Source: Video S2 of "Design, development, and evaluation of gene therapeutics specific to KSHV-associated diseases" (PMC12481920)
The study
The authors build an adeno-associated virus vector (AAV8-TR2-OriP-TK) carrying an engineered thymidine kinase under KSHV regulatory sequences. The kinase is meant to convert the prodrug ganciclovir (GCV) into a compound that blocks DNA synthesis. They test the vector on cultured cells with and without KSHV.

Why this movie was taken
It belongs to a four-condition set (mock, GCV, GCV + OTX015, GCV + SAHA) following KSHV-infected cells; this one is probably 5 µM GCV alone. The cells are probably iSLK/KSHV, a human kidney carcinoma-derived line, given the vector; the legend does not name them. Single panel: transmitted light in grey with green fluorescence overlaid, probably EGFP carried by the KSHV genome. Clock from 0 to 3 d 18 h, about 3 h per frame. Field 0.93 x 0.69 mm; scale bar 400 µm.

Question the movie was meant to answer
How do the number, shape and green signal of the cells change, if at all, over several days in this condition?

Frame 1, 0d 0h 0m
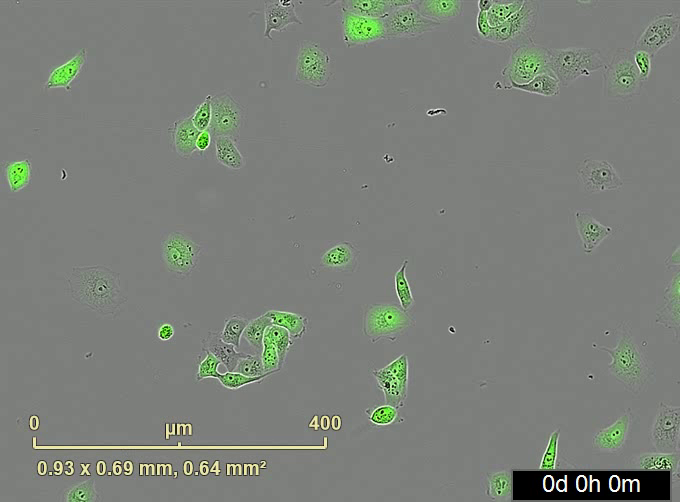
These are probably iSLK cells, an epithelial carcinoma line, carrying KSHV as a latent episome. In such cells the viral protein LANA tethers the episome to host chromosomes, so it is copied and passed on at division. The EGFP probably comes from the viral genome. If it is driven by a constitutive promoter, as in commonly used recombinant KSHV, it marks infection rather than lytic reactivation. The AAV vector should place an engineered thymidine kinase under KSHV sequences that infected cells activate. That kinase adds the first phosphate to ganciclovir, and cellular kinases complete the triphosphate, which is built into growing DNA and stalls replication. Harm should therefore appear mainly as cells pass through S phase, over a day or more, and the movie can test whether growth fails.

At time zero the culture is sparse and looks largely healthy. Roughly 45 to 50 cells sit singly or in small epithelial islands, most flattened and attached, with visible nucleoli and abundant free substrate for growth. EGFP varies widely, from strong to barely detectable, probably reflecting differences in episome number or expression, though compact cells also look brighter because they are thicker. A few rounded cells could be dividing, poorly attached or dying; one frame cannot distinguish these. Neither kinase nor drug activity is directly visible.

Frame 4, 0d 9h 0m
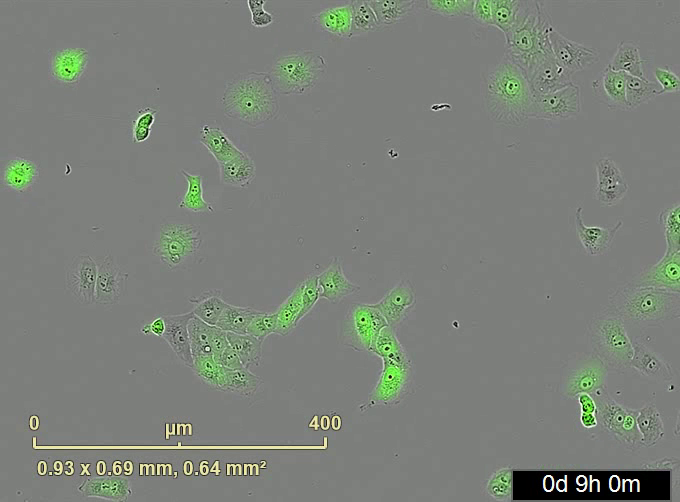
Over these nine hours the cells keep dividing and migrating, so no block to growth is visible yet. The isolated, weakly EGFP-positive cell at the left stays single through 3 h, becomes two contracted daughters by 6 h, and has respread as a flattened pair by 9 h. Three compact doublets elsewhere at 9 h, including a strongly EGFP-positive pair at the lower right, are probably finishing cytokinesis.

Ongoing mitosis does not rule out an active kinase. These cells may have copied their DNA before much ganciclovir triphosphate built up, and in herpes thymidine kinase systems cells can complete one cycle and fail in the next.

The islands also reorganise. Gaps within the central island close, and its edge cells crawl outward to join a formerly single neighbour, presumably forming new adhesions. The small round cell beside it stayed round through 6 h, too long for ordinary mitosis, and now touches the island with short protrusions. EGFP persists, and its dimming in spreading cells may simply reflect thinning.

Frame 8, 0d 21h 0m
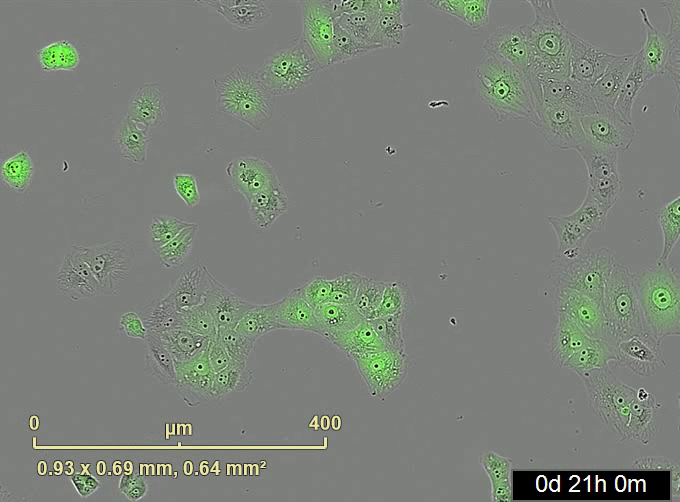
The cells are still completing mitosis at 21 h, so ganciclovir has not yet produced a visible block. A spread, EGFP-positive cell above the central island contracts into a lobed cluster at 12 h, then respreads as two daughters with a border between them. A cell on the right divides around 15 h, and the strongly EGFP-positive single cell at upper left rounds at 18 h and is a compact pair by 21 h. High EGFP therefore does not mark cells that have stopped cycling. These cells may have copied their DNA before much drug triphosphate accumulated, or may express too little kinase; the frames cannot separate these.

The two central islands merge into one continuous sheet, probably through new cell-cell adhesions. The small cell's contact with the island proves temporary: it separates by 15 h but flattens, so its long rounding was not death. A bright neighbour above instead shortens without dividing. I see no wave of death, and EGFP persists in daughters.

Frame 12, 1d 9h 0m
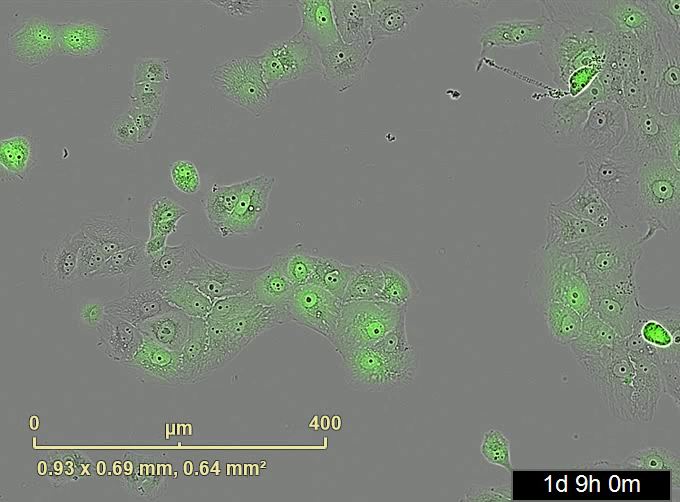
Some cells are completing what is probably a second division, while two strongly EGFP-positive cells lose their spread shape. In both weakly positive pairs left of the central sheet, the cells contract at different times between 24 and 30 h, leaving about four cells in each group by 33 h. One pair probably descends from the cell that divided near 6 h, so that lineage has passed another S phase without a block, perhaps with little kinase. A third pair, just above the sheet's left end, holds a contracted, lobed member at 33 h and is probably dividing too. The strongly positive upper-left pair separates and respreads.

The central sheet grows mainly by cell spreading, with little clear division. Several members, including one with a large nucleus and sharp border, look enlarged, as arrested cells can, though flattening could explain this.

At upper right, a spread EGFP-positive cell with one nucleus rounds by 30 h and is still compact but displaced at 33 h, trailing beaded residue, probably retraction fibres. A second single-nucleus cell rounds in the right island by 33 h. Adherent cells normally round up on retraction fibres to divide, but many divisions here pass from contraction to respreading within about 3 h. The first cell may therefore be held in a failing mitosis or be dying; these frames cannot decide. Their brighter EGFP may be compaction, not viral reactivation.

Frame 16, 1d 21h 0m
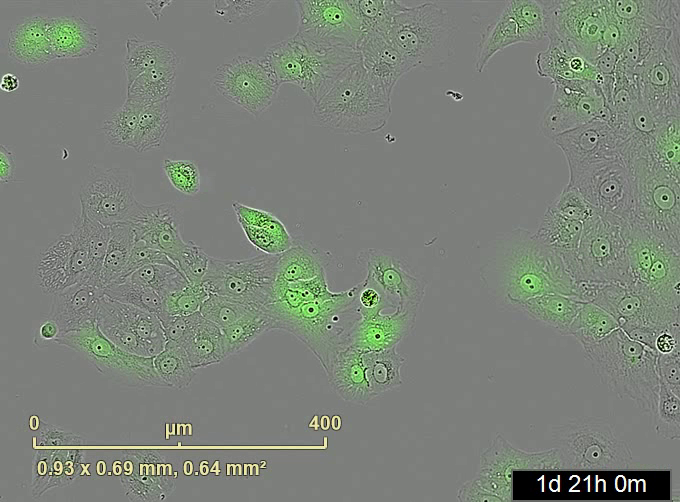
Cells now fail at division or die, as expected if ganciclovir triphosphate damages replicating DNA. In the right island, the rounded EGFP-positive cell is still compact at 36 h, after moving between its neighbours over beaded residue. By 39 h a spread EGFP-positive cell and a small granular body lie close by, and by 42 h that cell clearly has two adjoining nuclei with no border between them. The rounded cell at upper right is fragment-studded at 36 h, and where it sat an EGFP-positive cell respreads by 42 h, apparently with several small nuclei. Both cells had one nucleus before rounding, so they probably left a prolonged mitosis without cytokinesis, shedding fragments. The 3 h gaps leave that identity inferred. Elsewhere, failed mitosis produces multinucleate cells that stop cycling (PMC4562906).

Death is visible too. The central sheet's upper edge bows inward from 39 to 42 h, and by 45 h a granular round body sits in the gap where a flat cell lay. That cell probably died, although a drifting corpse could have lodged there.

By 36 h the lobed cell above the sheet's left end has divided, and the bright cell at the left margin shows a new border. Clear mitoses are otherwise scarce, whereas the companion movie that is probably the mock shows rounded mitotic cells throughout these hours, so sampling alone does not explain the lack. The bright doublet contracts into a compact spindle, while many survivors spread broadly, as arrested cells can.

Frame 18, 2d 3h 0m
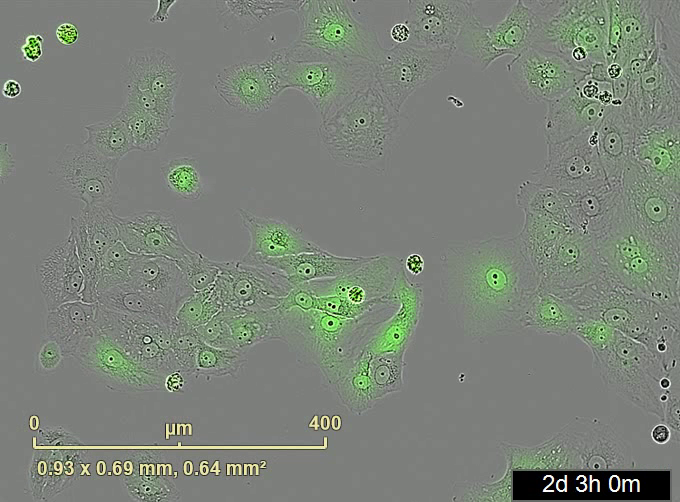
Cell death now accelerates and proliferation remains hard to find, as expected if ganciclovir-damaged cells are failing after trying to replicate. The clearest case is the strongly EGFP-positive upper-left pair, born near 21 h. One sister blebs and shrinks by 48 h, and the other is round and granular by 51 h. Both probably die by apoptosis, roughly a day after birth, perhaps because they inherited similar kinase levels and DNA damage. Their persistent EGFP suggests that their membranes have not yet leaked.

Elsewhere, a flat cell at the right edge of the central sheet probably became the second granular body there by 48 h, and another collapses at the lower edge by 51 h. Corpses also accumulate in the right island and at upper right. The probable failed dividers there remain spread, one with two nuclei and the other with several small ones.

Survivors spread thin lamellae across the central gap, while one EGFP-positive cell leaves the right island and becomes very broad with a large nucleus, compatible with arrest. The compact spindle respreads as two flat cells, so its contraction was reversible and it was probably two cells throughout. In the companion movie that is probably the mock, cells at this time nearly fill the field with few corpses, so this much death is not background.

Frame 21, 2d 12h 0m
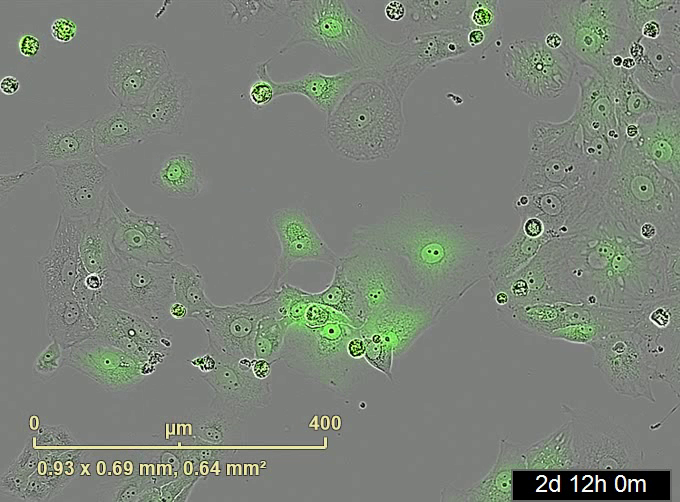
Cell death now spreads through the culture faster than any visible division replaces cells, which fits damage from incorporated ganciclovir surfacing after failed replication. In the upper group, an EGFP-positive cell is still flat at 57 h but round and granular by 60 h, tethered to its neighbour by a thin process. At upper right another rounds by 57 h, then becomes two unequal granular bodies, more like apoptotic fragmentation than cytokinesis. A third collapses at the bottom of the central cluster by 60 h. EGFP remains in these bodies, so their membranes have probably not yet leaked.

The central sheet thins as weakly EGFP-positive members disappear and corpses collect along its lower edge, so death is not confined to bright cells. One corpse settles among the cluster's survivors, perhaps being engulfed, though overlap could look the same.

Survivors remain motile: the broad EGFP-positive cell joins the cluster, while another gap opens above it. The five weakly positive cells at upper left all persist, spreading without division, as arrest would predict; low kinase activity might explain their survival.

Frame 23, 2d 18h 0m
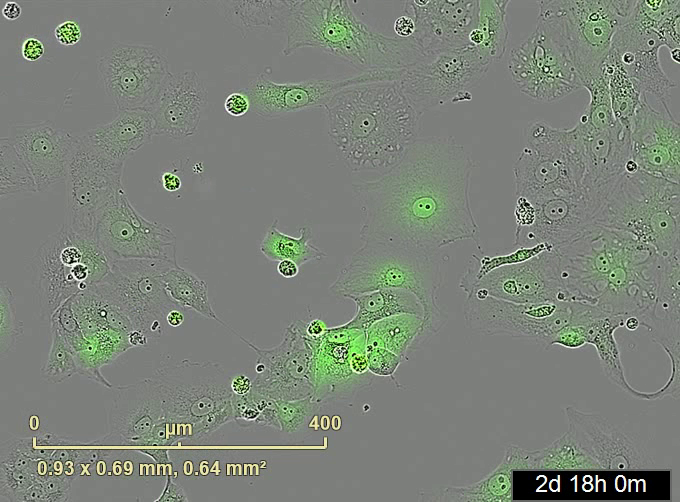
Cell death continues, and the surviving cells lose contact with one another, still with no clear mitosis; both fit delayed ganciclovir toxicity. The isolated EGFP-positive cell at upper left is flat at 63 h but a small granular ball with debris by 66 h, so its final collapse is fast. On the near side of the right island, another flat cell shrinks to a granular spindle over the same 3 h, probably dying.

The cell above the central cluster detaches by 63 h, trailing a long process, then becomes small and spiky beside a round body of uncertain origin. The central cluster also pulls away from the left group, leaving a thin tether. Within it, the strongly EGFP-positive cell contracts around an enclosed body that turns irregular, which strengthens the case for engulfment.

The broad, arrested-looking cell migrates into the upper gap, and the weakly positive upper-left cells persist. The dead upper-left sisters have kept EGFP since about 51 h, so retained fluorescence may reflect trapped protein, making my earlier inference of intact membranes less secure.

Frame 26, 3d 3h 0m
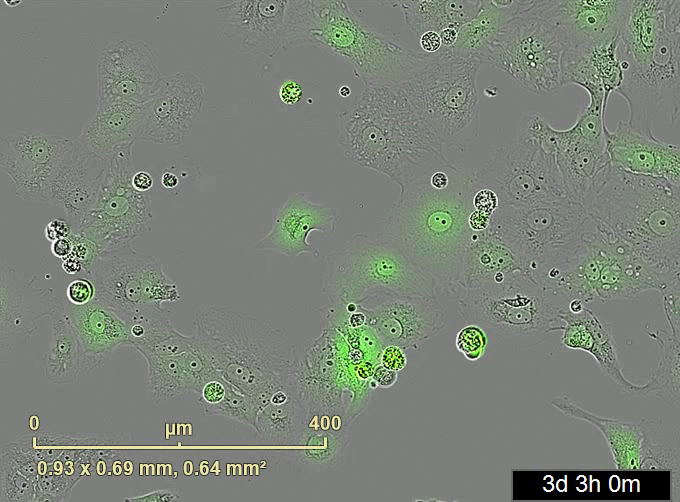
Death continues as survivors move into vacated space, and I still see no convincing division, consistent with lethal damage in some cells and arrest in others. Above the broad gap, the elongated EGFP-positive cell remains spread at 69 h but is a granular ball by 72 h. The right island's spindle likewise becomes granular and round by 69 h, supporting death. In the central cluster, the right-hand EGFP-positive pair contracts, then is replaced by one bright and one dimmer round body by 75 h; both probably die. The large lobed body in the nearby gap may have drifted in.

The spiky cell respreads, so its contraction was reversible and the body beside it was probably a loose corpse. The broad cell remains motile and undivided. The left and lower survivors reconnect, and the weakly positive upper-left cells persist.

The enclosed granular body remains with its bright host, still consistent with engulfment. The old upper-left corpses leave the field, so fewer visible bodies there do not mean less death.

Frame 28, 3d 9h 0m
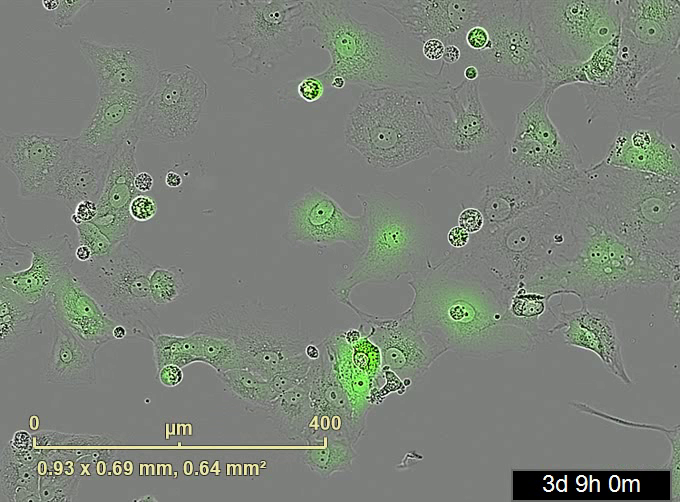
Death continues without a convincing division, while surviving cells stay strongly motile, so ganciclovir, if responsible, seems to block proliferation before it disables the cytoskeleton. Beside the right island, an EGFP-positive flat cell contracts into a granular spindle by 78 h and is missing by 81 h, probably dead and detached. At the top, another is replaced by a bright round body by 81 h; death seems likelier, but a single frame cannot exclude mitosis.

The broad, undivided cell crawls roughly 100 µm toward the central cluster in the first 3 h. A corpse from its upper edge now lies over its nucleus and stays there, so it is probably adhering or engulfed. In the cluster, the older enclosed body now sits within a compact, granular EGFP-positive cell, which may be a dying host.

The round bodies beside that cluster give way to shrivelled debris, supporting their death and showing that visible corpses undercount losses. The weakly positive upper-left cells persist.

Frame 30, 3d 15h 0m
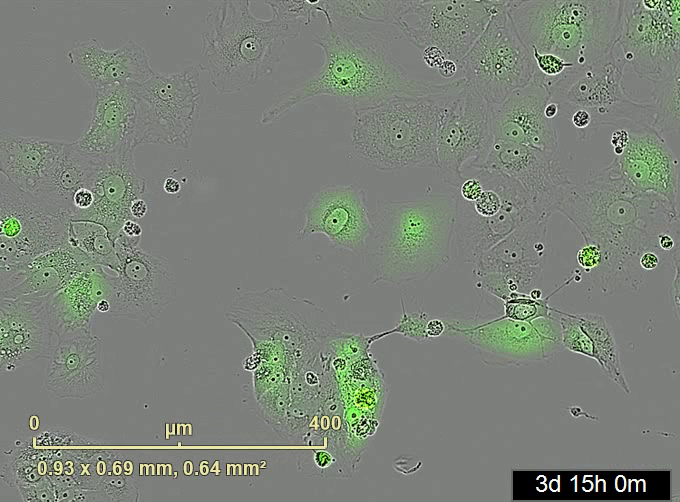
Cells keep collapsing faster than any visible division replaces them, as expected if ganciclovir-damaged cells go on failing days after exposure. In the right island, the spread EGFP-positive cell with two nuclei, which probably failed to divide at about 36 to 39 h, gives way by 84 h to a granular ball, a compact spindle and smaller bodies, all rounded and granular by 87 h. It had stayed spread for nearly two days and filled with vacuoles, so leaving mitosis without cytokinesis delayed its death but did not prevent it. The small cell below the central cluster is flat at 84 h but compact by 87 h. The bright ball at the top stays round and undivided through 84 h, then disappears, favouring death over the mitosis I left open. Several loose corpses vanish with it, so body counts still underestimate losses.

The broad cell moves off the corpse over its nucleus, leaving it at its trailing end; adhesion now looks likelier than the engulfment I suggested.

In the cluster, debris joins a spread, strongly EGFP-positive cell, whose outline now holds several granular bodies beside an apparently intact nucleus. It may be clearing neighbours. The left group separates again, while the weakly positive upper-left cells persist.

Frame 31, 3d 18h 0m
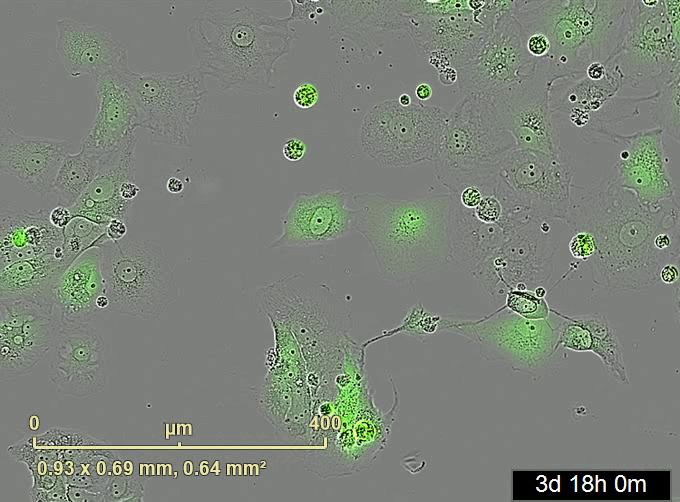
The culture ends with cells still dying and no convincing division. In the upper gap, the elongated EGFP-positive cell, still spread with a long tail at 87 h, is gone by 90 h, leaving two bright granular balls and smaller bodies nearby. That suggests rapid apoptotic rounding and fragmentation; mitosis is less likely given the granularity and satellites, although one ball could have drifted in. In the upper-right group, a compact EGFP-positive spindle becomes a granular ball, and a neighbour frays around debris. The cell with several small nuclei there is still attached, about two days after its probable failed mitosis.

In the central cluster, the strongly EGFP-positive cell narrows, leaving a curved process, while granular bodies gather at its lower end. One now has a sharp, vacuole-like rim, supporting engulfment, though the host's condition is unclear.

The two cells above the cluster spread into contact, and the weakly positive upper-left cells persist. About 50 attached cells remain, close to the starting number despite early divisions, so death has offset growth. In the companion movie that is probably the mock, a similarly sparse culture has become a crowded, continuous layer by this time, so treatment is the likely cause; the movies cannot separate the prodrug from vector or kinase effects.

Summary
These are probably iSLK cells carrying latent KSHV, with EGFP marking the viral genome. The vector's kinase should start converting ganciclovir into a triphosphate that damages replicating DNA, so harm should lag behind cell cycling. The cells behave that way, although neither kinase nor drug activity is visible. From 0 to about 36 h they divide, some probably twice, and their islands merge into sheets. Two EGFP-positive cells round up by 33 h and, instead of dividing, probably respread by about 42 h, one with two nuclei and one with several small ones. That suggests failed mitosis. After this, clear mitoses are scarce. Granular corpses appear by 45 h and death spreads from 48 h: flat cells become granular balls, often within one 3 h interval, and the central sheet breaks apart. Survivors do not visibly divide but enlarge, crawl into vacated space and re-form contacts, so motility outlasts proliferation. Death continues to 90 h. The sequence fits delayed replication damage, followed by failed mitosis, arrest or apoptosis, but the frames show only morphology, not the mechanism.

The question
The movie answers the descriptive question well. Attached cells rise from about 50 to about 80 at 33 to 45 h, then fall back to about 50 by 90 h; these are hand counts, and detached corpses and cells crossing the field edge make them approximate. Shape changes clearly: compact cells at 0 h, sheets at 33 h, then broad survivors among granular bodies at 60, 75 and 90 h. Total EGFP rises while the cells multiply and spread, peaks near 54 h and then slips, whereas EGFP per cell-covered area falls by about a third. It stays uneven between cells, and bright spots are often compact or dying cells, so nothing here demonstrates lytic reactivation. In the companion movie that is probably the mock, cells starting at similar density keep dividing and cover nearly the whole field by 60 h, with few corpses. Poor growth and death therefore probably come from the treatment. Each is one field, with its identity inferred from file order, and a vector-free ganciclovir control is still needed to show that the kinase is responsible.

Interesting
Failed mitosis may link drug damage to late death. In the right island, a cell that rounds at 33 h is probably the one spread with two nuclei by 42 h; it fills with vacuoles and dies between 81 and 84 h. A probable counterpart at upper right, with several small nuclei, is still attached at 90 h. In other p53-compromised cells, multinucleation blocks further proliferation (PMC8035210). Confidence is moderate for failed division and low for ganciclovir as its cause. A chromatin reporter imaged every few minutes, with and without drug, would test it.

Sister cells may share a fate. The upper-left pair, born near 21 h, dies within about 3 h of each other near 48 to 51 h, perhaps from inherited kinase levels or DNA damage. Confidence is low, from one pair. Lineage tracking with a tagged kinase and a DNA-damage reporter could test it.

Survivors may engulf dying neighbours. Granular bodies sit within a strongly EGFP-positive central cell, one with a vacuole-like rim at 90 h. Confidence is moderate, because overlap or a dying host could look similar. Confocal imaging with pH-sensitive dye-labelled corpses would distinguish them. Engulfment would also make corpse counts underestimate death.

Broad, undivided cells persist, including a weakly EGFP-positive upper-left group whose cells probably divided by 33 h. They may be arrested or senescent, or may have escaped through low kinase expression. Survival is clear; the cause is not. EdU labelling, senescence markers, kinase staining and drug washout would separate these, and show whether survivors can regrow.

